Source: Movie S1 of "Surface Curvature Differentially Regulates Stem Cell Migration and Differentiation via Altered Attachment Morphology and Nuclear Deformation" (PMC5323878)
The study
The authors make cell culture chips from a poly(trimethylene carbonate) resin by stereolithography, with flat areas, convex spherical bumps and concave spherical pits (250 to 750 µm in diameter, larger than a cell). They seed them with bone-marrow stem cells from one human donor and examine migration, attachment and differentiation.

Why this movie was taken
It belongs to the live migration experiments. Living cells are filled with CellTracker Green, shown here in grey. Two-photon z-stacks (4 µm spacing) were taken every 45 min for up to 24 h at 37 °C. A yellow arrow in the first frame points to one cell. No clock, scale bar or surface label is visible in the two frames seen. The first and last frames look like different fields, so the file may join several recordings; which surface each shows is unsure.

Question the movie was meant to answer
How do the cells move and change shape over time on surfaces of different curvature?

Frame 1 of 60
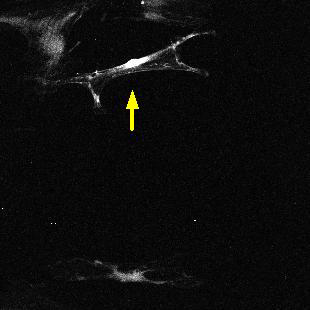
Human bone-marrow stem cells are crawling on a polymer surface, and the experiment asks whether curvature on a scale larger than a cell changes how they move and what shape they take. Such cells normally push out actin-driven protrusions, grip adsorbed protein through integrins, and pull the body forward with myosin II before the rear releases. Their stress fibres resist bending, so a cell in a pit could probably lower its strain by stretching between a few adhesions, whereas one on a bump must bend over it or reorient. CellTracker Green fills the cytoplasm after esterases trap it inside, so it reports cell shape and thickness, not actin or adhesions.

The arrowed cell is already attached and under tension: its thick, bright body is drawn into a spindle, both ends fork into thin processes, and its lower edge arcs inward between them, as expected of a contractile cell held at separate anchor points. Opposed pulls from the two ends leave no clear leading edge, so its direction of travel cannot yet be told. The neighbours, a broader cell with several arms and a fainter, elongated cell far below, are mostly separate, leaving open surface to explore. Their dimness could reflect depth or dye load. One frame cannot establish whether this surface is flat, convex or concave.

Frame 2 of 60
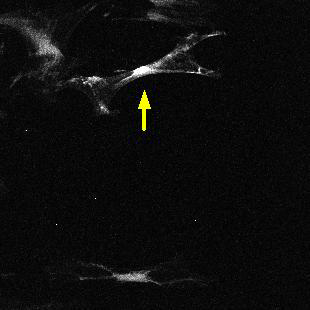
The arrowed cell is beginning to polarise and move away from its broad neighbour, so the tug-of-war between its ends now seems to favour the far fork. Both tips of that fork have advanced, its arms now diverge almost directly from the body with a faint sheet between them, and the thick body has shifted the same way. The opposite end still reaches back, but its link to the body has thinned and its cytoplasm is gathered in a beaded patch. This fits protrusion in front while myosin II draws the body forward against rear adhesions that are slipping but not yet released. CellTracker cannot show those adhesions directly.

Drift of the whole field is unlikely, because the distant lower cell keeps its body in place while reshaping its slender arms. The broad neighbour has also changed, from a rounded body to an arched band, probably by contracting between anchors, though a change in depth could contribute. One step is too little to establish persistent migration.

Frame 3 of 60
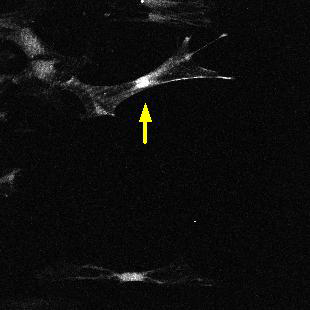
The arrowed cell has not committed to leaving. Its body has shifted sideways toward the open surface instead of further along the far fork, while both ends still hold. Its rear now joins the body through a continuous sheet where the cytoplasm was beaded, and the lower rear foot has stayed put. My earlier reading of a slipping rear therefore looks premature.

The far fork is splitting its roles: the arm nearer the open surface has lengthened into a taut, gently curved edge, while the other has drained to a thread ending at its old tip, with a short new branch beside it. That thread resembles a retraction fibre, probably myosin-driven withdrawal from an adhesion that still grips. The distant lower cell's body remains in place, again arguing against drift.

The broad neighbour now appears as two bodies separated by a dark gap. They could be overlapping cells moving apart or recent daughters, but no mitotic rounding was captured.

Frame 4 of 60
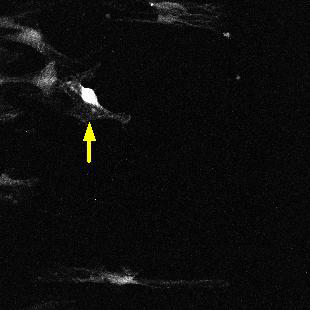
The arrowed cell has lost its grip at the far fork and recoiled onto the end I had called its rear, reversing direction within one interval. Both long arms are gone, and the body now sits over the former rear sheet, close to its neighbour. Small dye-filled specks remain almost exactly where the two arm tips had been, so the arms probably tore or pinched off, leaving cytoplasm on adhesions that still gripped. Myosin II tension would then pull the body toward the surviving anchors. My frame 2 reading that the far fork was winning was wrong.

The body is now compact and much brighter, as expected when the same dye-filled cytoplasm gathers into a thicker shape. Rounding for mitosis is possible, but retained processes and a blunt-ended protrusion toward the open surface favour retraction with renewed probing.

The neighbouring bodies have separated further, supporting two cells. The distant cell has lengthened its arm on one side while its body shifted slightly the other way, so the recoil is not field drift.

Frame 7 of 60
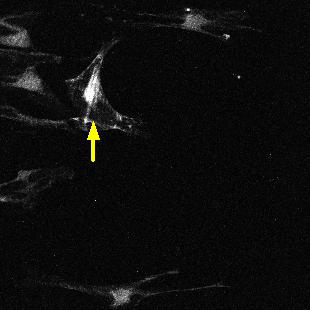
The arrowed cell has recovered from its recoil by respreading almost in place, so this interval is re-anchoring rather than travel. Most of the spreading came early: an arm extended between its neighbours and the open surface, while a sheet broadened on the opposite side. The cell then stretched along this new axis. Its inward-curved edges between attached corners suggest that actin-driven protrusion made new anchors and myosin II is again loading them. The body dims as its cytoplasm spreads thinner, and a single body persists, which weakens the mitosis alternative.

The two nearby cells have drawn back, widening the gap. Contact repulsion is possible, but ordinary migration would look the same. Meanwhile, a process from another cell has reached close to the arrowed cell's foot.

The cell near the upper edge of the field is more directional, its body advancing along its long axis behind an extending process. The distant cell instead pulls its body sideways between arms, one newly branched. The stranded dye-filled specks remain fixed, consistent with residue stuck to the surface.

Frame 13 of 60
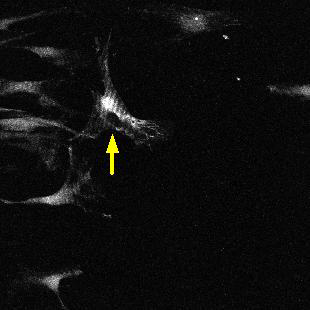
The arrowed cell has turned re-anchoring into movement toward the open surface, slowly at first. Its body stayed nearly still while the sheet ahead of it broadened and developed a dark, bright-rimmed patch, either very thin cytoplasm or a true opening. In the last two steps, dye-filled cytoplasm gathered along the open-surface side, the foot there fanned into fine ribs, and the body followed. The opposite arm narrowed but still holds, so the cell is polarised without having released its rear. The ribs suggest bundled actin, which this dye cannot confirm.

Cells from the crowded side are also advancing, including one that reaches a curved arm toward the arrowed cell. Proximity has not visibly repelled them, weakening the contact-repulsion idea.

The upper cell backed up and then returned, carrying a bright speck while the stranded ones stayed fixed; my frame 7 description of it as directional was premature. The distant cell also appears to have reversed abruptly along one arm, though it skirted the field edge.

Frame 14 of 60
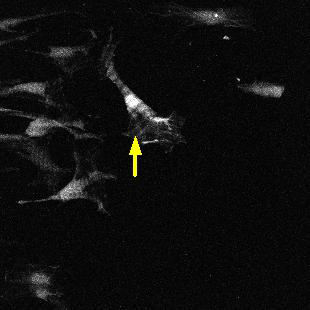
The arrowed cell has now moved its body as well as its front: it has let go of the crowd-side foot and slid toward the open surface in one fast step. The body advanced slightly more than the ribbed front did, as expected when myosin II pulls on new front adhesions and weaker side anchors fail. The rear arm's tip still holds, so the arm is stretched obliquely into a trailing tail. Ahead, a thin sheet now spans the former dark patch, with a bright lower rim that is probably a fold or ruffle.

The cells behind follow the same way. The curved-arm cell moves its body forward, extends new branches and trails a taut thread, while its old arm fades. From the opposite side, another cell crosses toward the open surface, tapered end first, with its blunt rear now in view. Opposing movements past the fixed specks exclude drift and argue against one shared direction, though open space could be drawing cells from both sides.

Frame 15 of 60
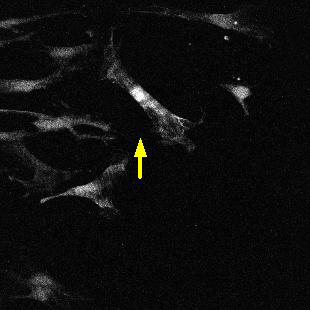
The arrowed cell is extending its front while its rear still holds, so its body has gained almost no ground along its own axis. The front sheet has reached further and split into a blunt foot and a thin, hooked process. The crowd-side part of the sheet, with its bright rim, has withdrawn, leaving the cell a nearly straight bar. Its body shifted sideways onto the line between its two ends, as myosin II tension would do once side anchors fail. The rear arm has broadened, so my frame 14 "trailing tail" is not yet a tail about to release.

The former curved-arm cell shows the step this cell is missing: its rear thread has let go and shortened to a small knob, while its body moved forward and its front arm thickened.

The cell approaching from the opposite side has also pulled in its rear, becoming compact and brighter, while advancing its tip and putting out a new side process. It moved past a fixed speck, so this is real travel.

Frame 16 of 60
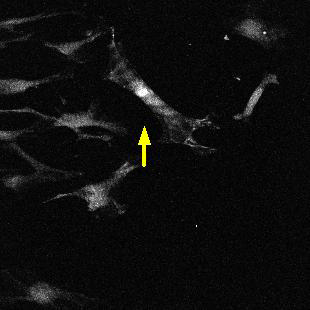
The arrowed cell is stretching rather than travelling: its front has advanced while its body stays almost in place and its far rear tip still holds. The front has resolved into two prongs, both reaching further toward the open surface, with an inward-curved edge between them that barely advanced. This suggests paired anchors loaded by myosin II. The rear process has thinned to a beaded thread, so release may be nearer, but it has not happened.

The crowd-side cell nearest it moves its body well forward along one arm, alongside a long thin process that probably belongs to another cell behind it. The former curved-arm cell also broadens forward, but its rear tip has not moved and is now drawn into a thread, so that end had re-gripped rather than come free.

The cell that had been approaching has respread into a bar, one foot close to the arrowed cell's front while its body shifts away. Contact could have turned it, but spontaneous reversals are common here. The upper cell has released its long crowdward process and keeps moving the other way, toward the field edge, carrying its speck past fixed ones. The distant cell, which looked like two adjoining bodies in frames 14 and 15, is one body again with about the same total dye signal, so division is unlikely.

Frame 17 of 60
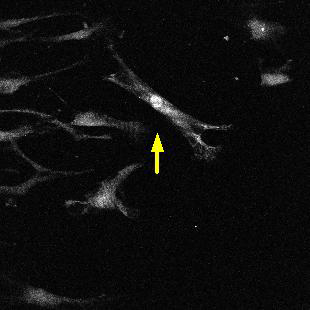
The arrowed cell has turned its stretch into travel: its body moved well toward the open surface, while the long rear process shortened and faded. The old rear tip has probably released, though an undetectably thin strand could remain. The cell is not free, because a crowd-side corner held almost in place and is now drawn into a second tail. In front, one prong lengthened and the other fanned into a ribbed foot, while the sheet behind them narrowed, as expected if myosin II pulls the body against new front anchors.

The former curved-arm cell also advances, its rear thread retracting to a knob. The nearest crowd-side cell moves behind a ribbed front, sliding clear of the other cell's long process, which stays where it was.

The bar-shaped cell lost its foot near the arrowed cell and collapsed onto its opposite anchor. Contact repulsion is possible, but no contact was visible and its body was already leaving. The fixed specks barely shifted.

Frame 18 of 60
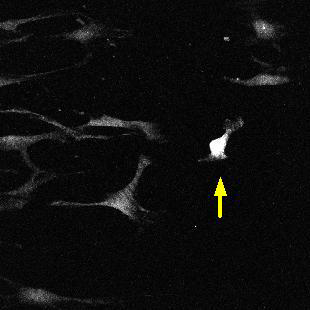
The arrowed cell has finally released its rear and snapped forward, gathering its body between the two front anchors it had been loading. Both tails are gone, while the open-surface prong remains as a short arm with a looped tip and the former ribbed foot as a small base. The same recoil in frame 4 cost it ground, but here the front held, so stored myosin II tension became net travel. Faint flecks near both old tail tips suggest the rear tore away and left residue. The compact body is now extremely bright, as expected of thicker cytoplasm. Mitotic rounding is possible, but its angular outline and retained processes favour recoil.

Behind it, the nearest crowd-side cell advances and bends its ribbed front. The former curved-arm cell also moves forward, its upper foot holding and widening, but a longer process now trails behind, so its rear has probably extended again. The bar-shaped cell keeps its far end and respreads toward the crowd, passing over a fixed speck, which weakens lasting repulsion.

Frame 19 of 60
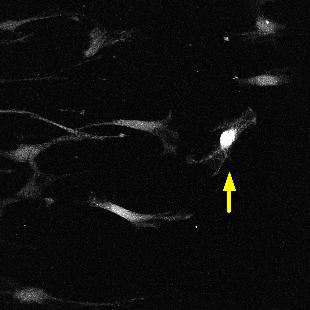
The arrowed cell is rebuilding its anchors after the recoil while its body keeps moving toward the open surface. Its front has passed the old looped tip and widened into a thin sheet. Behind, the small base has lengthened into a beaded arm beside a new, finer strand. These rear processes end beyond the old base, so they are not simply retraction fibres left by the moving body. The body has become a smoother, still very bright oval, so rounding for mitosis remains possible, but the new spreading favours migration.

The former curved-arm cell has switched axes with little body travel: its upper foot and long tail withdrew while a process grew toward the open surface. Holding that foot, as in frame 18, was therefore not commitment. The nearest crowd-side cell advances, fanning into separate forward lobes while its rear thins to a thread. The bar-shaped cell drew back its recent crowdward tip, uncovering the fixed speck it had spread over, while its body stayed nearly still.

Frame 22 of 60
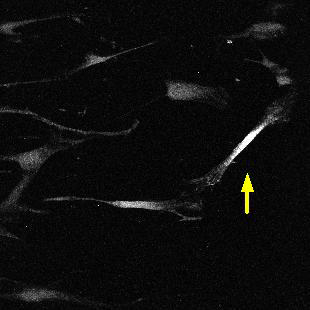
The arrowed cell has re-spread into a two-ended stretch rather than repeating its release. Its beaded rear processes first filled into a broad ribbed fan while the front sheet lengthened. That fan then narrowed to a foot as the opposite end kept advancing, and only in the last step did the body slide forward and flatten into a taut bar. Protrusion probably sets both anchors, and myosin II then aligns the cytoplasm between them. A single body still persists, making mitotic rounding unlikely.

The nearest crowd-side cell favoured its upper lobe: its rear thread faded, the lower lobe dwindled to a strand, and the body travelled quickly past its old front. The former curved-arm cell instead regrew a long rear while one front prong held and another caught up with it, so it stretched more than it moved.

The bar-shaped cell shifted away early, before the arrowed cell's front drew close, so contact repulsion cannot easily explain that move. The fixed speck it had covered stayed behind.

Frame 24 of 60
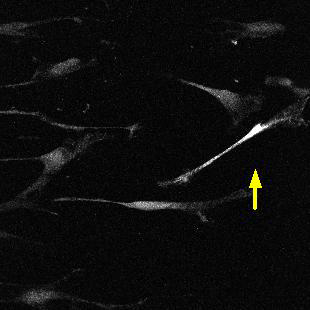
The arrowed cell is lengthening at both ends, so its pole on the crowd side is an active protrusion and not just a tail. That tip pushes back toward the crowd in each step while the opposite sheet spreads to the field edge, where further advance would be hidden. The body slides forward mainly in the first step, then slows as the link behind it narrows from a ribbed fan to a straight strand. Myosin II loading between two holding anchors would do this, and no release has occurred.

The cell that had been nearest on the crowd side, now blunt and alongside, plants a forked foot beside the arrowed cell, then hauls its body after that foot and draws out a tapered tail, again arguing against lasting repulsion. The former curved-arm cell also extends, its front outrunning its body. Near the upper crowd, a spindle cell loses its forward thread and snaps back compactly, much like the arrowed cell's recoil in frame 4. Nearby fixed specks barely shift, so these opposed movements are real.

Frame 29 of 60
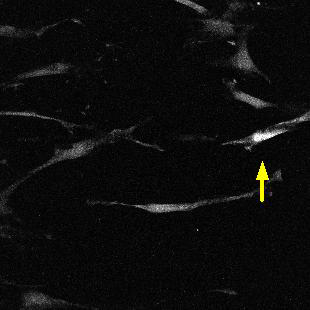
The arrowed cell has lost its crowd-side pole after a long stretch, while the opposite end held. That pole kept reaching toward the crowd as its shaft thinned to a taut thread, with the body nearly still. Within one step the thread vanished and the body rounded up, bright and thick, having shifted only slightly toward the field edge. As in frame 18, myosin II tension probably broke the weaker anchors, but the body already lay close to its remaining hold, so recoil yielded little travel. The cell then re-flattened and put out new short crowdward processes.

The blunt neighbour swung alongside, drew out a parallel process, then lost it too, leaving a faint streak, and its body moved off the arrowed cell. The former curved-arm cell dropped its lower prong and fixed a far foot; its rear tip slipped forward in steps, but its body gained little.

A cell entering from the field edge travels steadily past both, opposite to the arrowed cell's shift, overlapping the bar-shaped cell on the way. The upper cell also moves crowdward, past the fixed speck stranded since frame 4; the speck it once carried is no longer seen.

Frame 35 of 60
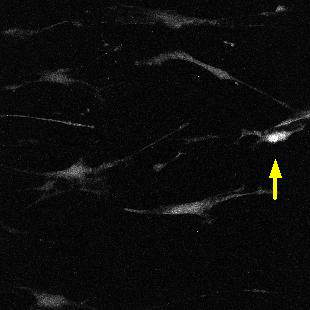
The arrowed cell repeats its unsuccessful crowdward reach. Its short processes give way to one slender arm that lengthens while the body stays almost still. Two anchors can balance myosin II pull without moving the cell; the arm then withdraws and the body shifts toward the field edge, leaving a new short, branched process. A dark gap now isolates the strand above it, so part of the edgeward hold I credited to this cell probably belonged to a neighbour.

Another crowd cell, now the nearest on that side, reverses. Its upper front thins to a thread and its long rear lets go, then the body drops back, brightens and re-spreads several arms. A dye-filled island comes free where its lower front crosses a long thin process reaching in from the crowd. A faint line links island and process before fading, so the island is probably that process's shed tip, though this cell's own prong is possible. It still changes shape.

The blunt neighbour is the clear contrast: it now travels crowdward behind a broad front, trailing a long thread to the field edge, past specks that stay fixed. The cell that had entered from the edge turns and heads out again. The former curved-arm cell, now the lower cell, advances edgeward, its rear slipping forward while its front shortens and re-branches.

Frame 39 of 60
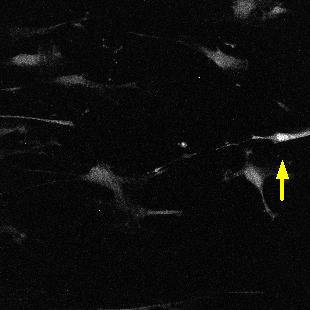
The arrowed cell has tried crowdward again and failed. Its branched process ran out as a fine thread toward the old island, then consolidated into one arm while the body narrowed to a spindle. The arm then shortened and the body barely moved, as expected if myosin II strains weak outer contacts against a firmer edgeward hold. The island has tightened into two knobs joined by a thread, and the knob nearer the arrowed cell has crept toward it, so an unseen link may be pulling. The blunt neighbour's old streak has also drawn up into a small bright bead, probably membrane rounding under its own tension. The gap to the strand above has closed, so my frame 35 suggestion that it belonged to a neighbour is less secure.

The nearest crowd-side cell reverses once more: a thin sheet spreads first, one corner lengthens into an arm, and the body follows. A second corner briefly meets the island's outer knob but does not carry it along.

The crowdward traveller, my frame 35 contrast, also turns back. Its front thins to threads, its old rear thread breaks up, and a blunt end now faces the field edge. The lower cell lets go of its old rear and swings toward the arrowed cell, its former side foot becoming a tail. Direction thus appears provisional, following whichever anchors hold.

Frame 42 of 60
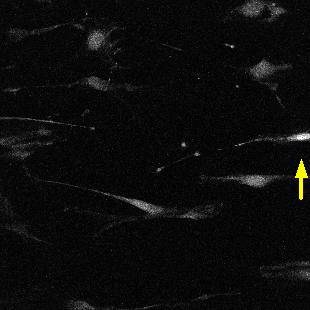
The arrowed cell is finally turning its failed crowdward reach into travel toward the field edge. Its body slides that way in every step while the crowdward arm stretches into a beaded tail and then shortens. This fits myosin II pulling against a firm hold hidden beyond the field, as crowdward anchors give way. Of the two knobs beyond the arm, the nearer slides a little further edgeward while the outer holds, so a strand too thin to see may still join them to the cell.

The nearest crowd-side cell keeps going edgeward, following its lower arm. The arm's tip broadens into a fan, the body moves up behind it, and a long thread trails at the rear. It passes the old island and leaves both knobs in place, so the island was not this cell's advancing front.

The lower cell drops its oblique tail and stretches between two opposed processes, nearly parallel to the arrowed cell; shared guidance is possible but untested. The former crowdward traveller leaves its old thread, rounds up and sprouts new arms edgeward. Another upper cell also crosses quickly that way as it compacts. Fixed specks exclude drift, but this brief agreement does not establish a curvature cue.

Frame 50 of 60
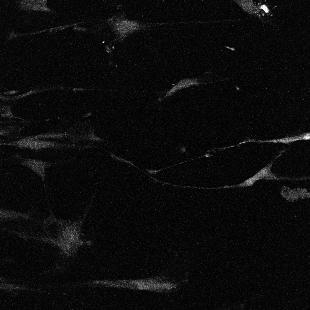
The nearest crowd-side cell appears to pull itself in two. Its body retreats crowdward, fast and then slowly, while its broad front advances to the field edge. The shaft between them thins to a thread and disappears, and the front then gathers into a blunt patch. Opposed traction, with myosin II tension, probably tore the link. In other work, cells stripped of their nuclei can still polarise and migrate on flat surfaces (PMC7500557), so this may be a nucleus-free fragment. The patch is large and partly beyond the field, however, and no nuclei are labelled, so a separate cell remains possible.

The arrowed cell's body slips largely out of view and later returns, while its arm extends back to the two knobs as a continuous strand. The nearer knob slides further edgeward, as if this cell now pulls on the residue. The lower cell sends a long thread past the far knob while its body holds, shifting edgeward only late.

The bottom cell travels steadily crowdward, while the former crowdward traveller drifts edgeward out of view. Another upper crowd cell, long poised between two thin arms, jumps edgeward in one step, drawing out a rear thread. The brief shared direction has gone, weakening a common guidance cue. At the upper edge, a body becomes a small, intensely bright clump ringed by flecks in the last step; collapse or death is possible.

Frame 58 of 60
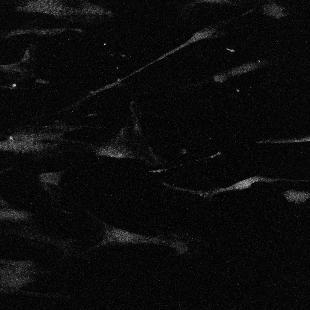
The arrowed cell breaks its crowdward arm for good and keeps withdrawing toward the field edge, until only a thin process remains in view. The nearer knob slides a last short way as the link parts, then both stay nearly in place, supporting the idea that the cell's tension had dragged it. The lower cell also loses its outer thread early and briefly reaches out again, yet its body slides slowly crowdward, so losing that anchor did not set its direction.

The cell that shed its front, now star-shaped, shows a more orderly cycle. One process runs quickly toward open surface, slows, and the body follows while rear threads stretch and fade. Probably actin protrusion secures the front before myosin II brings up the bulk. The bottom cell, close by, continues crowdward until it reaches the field edge. From the crowd opposite the knobs, a new cell separates and spreads several arms toward them.

The fast upper cell swings its axis and stretches into a long oblique bar, its body moving edgeward from a trailing crowdward tail. Above it, the bright clump persists for three frames and then is gone. Fixed specks exclude drift, and the opposed travel again argues against one shared direction.

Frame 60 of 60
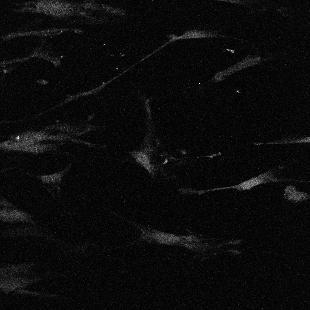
The multi-armed cell beside the knobs is turning its reach into travel: in both steps its body moves toward the field edge while the long side arm swings along. The cell then gathers into a tilted wedge, its rear corner following, as expected when myosin II pulls the bulk toward newer front anchors. The knob nearer to it slides and rounds up as this front arrives, though the far knob holds, so that residue is not firmly fixed. Pushing or recoil of the linking thread could explain it.

The star-shaped cell moves fastest and also edgeward; its front forks into two prongs as the body catches up. The bottom cell, by contrast, stays pressed at the crowd-side edge of the field. The lower cell straightens and shortens its crowdward arm as its body shifts edgeward. The upper cell loses its fine forward thread and stalls, while its "trailing tail" lengthens crowdward, so that end is probably active too.

Only the arrowed cell's thin process remains visible, barely changed. Cells repeatedly reverse as anchors fail, but without a known surface this cannot be tied to curvature.

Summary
Stem cells here move by a tug-of-war. Protrusions, presumably actin-driven, make new anchors. Tension, probably from myosin II, then builds until one end yields, and whichever anchors hold set the direction. Such discontinuous movement, with transient protrusions and abrupt rear retractions, is known in fibroblasts (PMC10881163). Forty-five-minute spacing would make 60 frames about 44 h, beyond the stated 24 h, so I give frame numbers rather than hours.

The arrowed cell stretched between forked ends (frames 1–3), lost its far fork and recoiled (4), then re-spread (7). It polarised toward open surface (13–17), and rear release with a holding front became net travel (18). Those two releases were its largest single steps, about a fifth and a quarter of the field width. It re-stretched (22–24), then repeatedly reached crowdward and failed (29–39). Edgeward withdrawal followed (42), with a partial return by 50. Only a thin process remained by 60.

Other cells also reversed repeatedly, while some invaded initially open surface. One neighbour came alongside the arrowed cell (24), crossed crowdward (35), then turned back and left (39–50). Residue left at frame 4 persists, drifting slowly, to frame 60, so this is one continuous field, not joined recordings.

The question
The movie answers this partly. It clearly shows how cells move and change shape: spindle or forked stretching (1), a ribbed front (13), compact recoil (18), a slender reach or long trailing thread (35), and bars, wedges and tails (60). Movement is intermittent and often reverses, with long stretches of shape change and little travel.

It does not answer the curvature part. No flat, convex or concave area can be identified here, and depth cannot be read from the display. The companion movies show stained cells turned in space on a concave and a convex surface, without migration, so they offer no moving comparison. Opposed travel at 14, 24 and 58 argues against one shared direction, but does not exclude a curvature effect on speed or orientation. On smaller, wave-shaped surfaces, stem cells avoid convex regions and settle in concave valleys (PMC6162274).

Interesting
Cells leave dye-filled residue where arms fail (4, 29–60). One piece, probably the shed tip of a long process, came free by 35, tightened into two knobs joined by a thread, and was then dragged as the arrowed cell reconnected (50). It could be torn cytoplasm, retraction fibres or migrasomes, vesicles that form at the tips or branch points of such fibres (PMC9786993). I am fairly confident of the residue, not its type or owner. Membrane and tetraspanin-4 labels with faster imaging would test it, and show whether later cells respond to it.

One crowd cell seemed to tear off its advancing front (42–50), and the front stayed as a blunt patch to 60 while the body spread and travelled again. It could be a cytoplasmic fragment without a nucleus. My confidence is low to moderate: the thinning link is clear, but the patch is large and cut by the field edge, so a separate cell could be involved. Nuclear, membrane and actin labels in full z-stacks would decide.

Many cells stretch along roughly similar axes yet travel oppositely (24, 35, 58), although some lie across that axis (60). A surface cue might orient cells without setting their polarity. Confidence is low to moderate, since crowding or surface texture could do the same. Registering cell axes to surface topography, with flat and sparse controls, would test this.

